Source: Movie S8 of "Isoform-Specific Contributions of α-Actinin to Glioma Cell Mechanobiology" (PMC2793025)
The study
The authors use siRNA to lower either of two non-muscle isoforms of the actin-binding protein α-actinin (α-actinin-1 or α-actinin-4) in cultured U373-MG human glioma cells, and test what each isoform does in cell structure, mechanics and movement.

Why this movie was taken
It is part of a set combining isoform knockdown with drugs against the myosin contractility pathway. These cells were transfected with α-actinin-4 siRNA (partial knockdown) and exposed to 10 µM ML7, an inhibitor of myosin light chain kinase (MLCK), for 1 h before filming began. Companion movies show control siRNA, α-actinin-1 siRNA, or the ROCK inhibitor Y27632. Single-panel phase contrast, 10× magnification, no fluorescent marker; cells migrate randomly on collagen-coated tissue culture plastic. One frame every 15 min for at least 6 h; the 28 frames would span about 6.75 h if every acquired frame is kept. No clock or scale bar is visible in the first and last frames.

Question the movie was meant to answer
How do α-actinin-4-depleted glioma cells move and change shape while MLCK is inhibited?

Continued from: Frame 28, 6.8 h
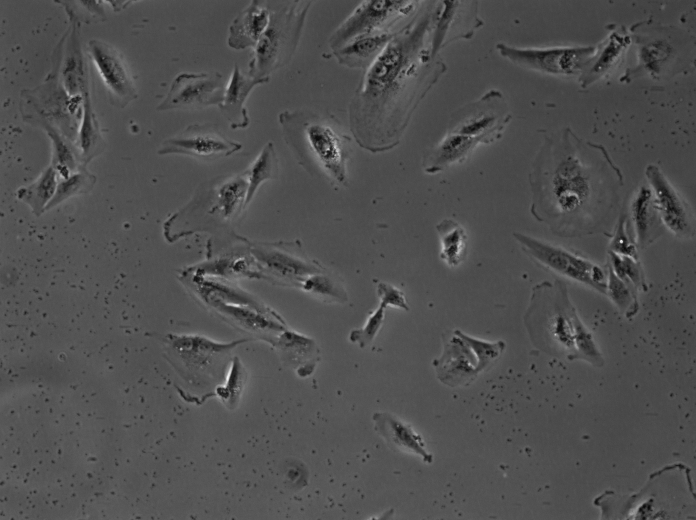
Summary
These glioma cells move by coupling actin-driven protrusion and integrin adhesion at the front to actomyosin pulling at the rear. With α-actinin-4 reduced and MLCK inhibited, protrusion and adhesion stay active, but the cells rarely turn them into sustained travel. The field is almost still for the first quarter-hour, a spindle cell collapses (0.5 h), then many cells spread (0.8–1.5 h) as activity builds over about two hours. Some lamellae collapse by 1.8 h, and edges keep cycling afterwards: ruffles gather into single fronts at 2.5–3.0 h, then shift, fade or reverse within 15–30 minutes. Two cells round and probably divide. One is a sphere at 3.2 h and two by 4.0 h; the other is a sphere by 4.5 h and two by 5.0 h. Both sets of probable daughters respread, and the second pair is still joined by a neck at 6.8 h. Most cell bodies end within about half a body length of where they began. Residual myosin activity, probably ROCK-driven, may supply the contraction that remains.

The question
The movie answers the descriptive question, but not the cause. Under this treatment the cells stay adherent, change shape vigorously and travel little; the very large flat cell at the top moves furthest, narrowing into a tongue that advances to the central cell. The ground covered by cells overlaps by 62% after 5 h, against 44% with control siRNA plus ML7, 41% with α-actinin-4 siRNA alone, 24% with control siRNA and 46% with α-actinin-4 siRNA plus Y27632. That fits slower travel when both treatments are combined, but it is one movie each, and this more crowded field raises the overlap (20% by chance, 10–14% in the others). The early spreading should not be credited to ML7: the α-actinin-4 siRNA movie with Y27632 has a similar build-up of activity, and both brighten and drift early, as if settling after handling, while control siRNA with ML7 is steady from the start. Replicate tracks and measured knockdown would settle each treatment's share.

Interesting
Probable division proceeds under MLCK inhibition (3.2–5.0 h), and a sphere also becomes two in the control siRNA movie with ML7. In HeLa cells 10 µM ML7 leaves phosphorylated myosin at the contractile ring while Y27632 perturbs it (PMC3737224), and in insect spermatocytes ML7 reverses furrows at 75–80 µM but has little effect at lower doses (PMC1888687). I am fairly confident of division, less so that ROCK or citron kinase drives it here. Imaging labelled chromatin and phosphorylated myosin light chain, with ROCK or citron kinase blocked, would test it.

The second pair is still joined at least 1.75 h after two spheres appear, while the daughters pull apart. The neck could be a midbody bridge awaiting abscission, or simple contact; my confidence is low. A midbody marker such as MKLP1 and longer filming would separate these.

The very large flat cell shows faint curved lines until 1.8 h; they have mostly gone by 2.0 h and stay absent in the sharp frames at 3.2–3.5 h. They may be actin bundles dismantled as tension falls, but wrinkles or folds would look alike. Labelled actin during ML7 addition and washout would tell. Lower tension is not a given: in fibroblasts α-actinin-4 knockdown reduced motility and adhesions but raised traction (PMC2978680), so traction force microscopy is needed here too.

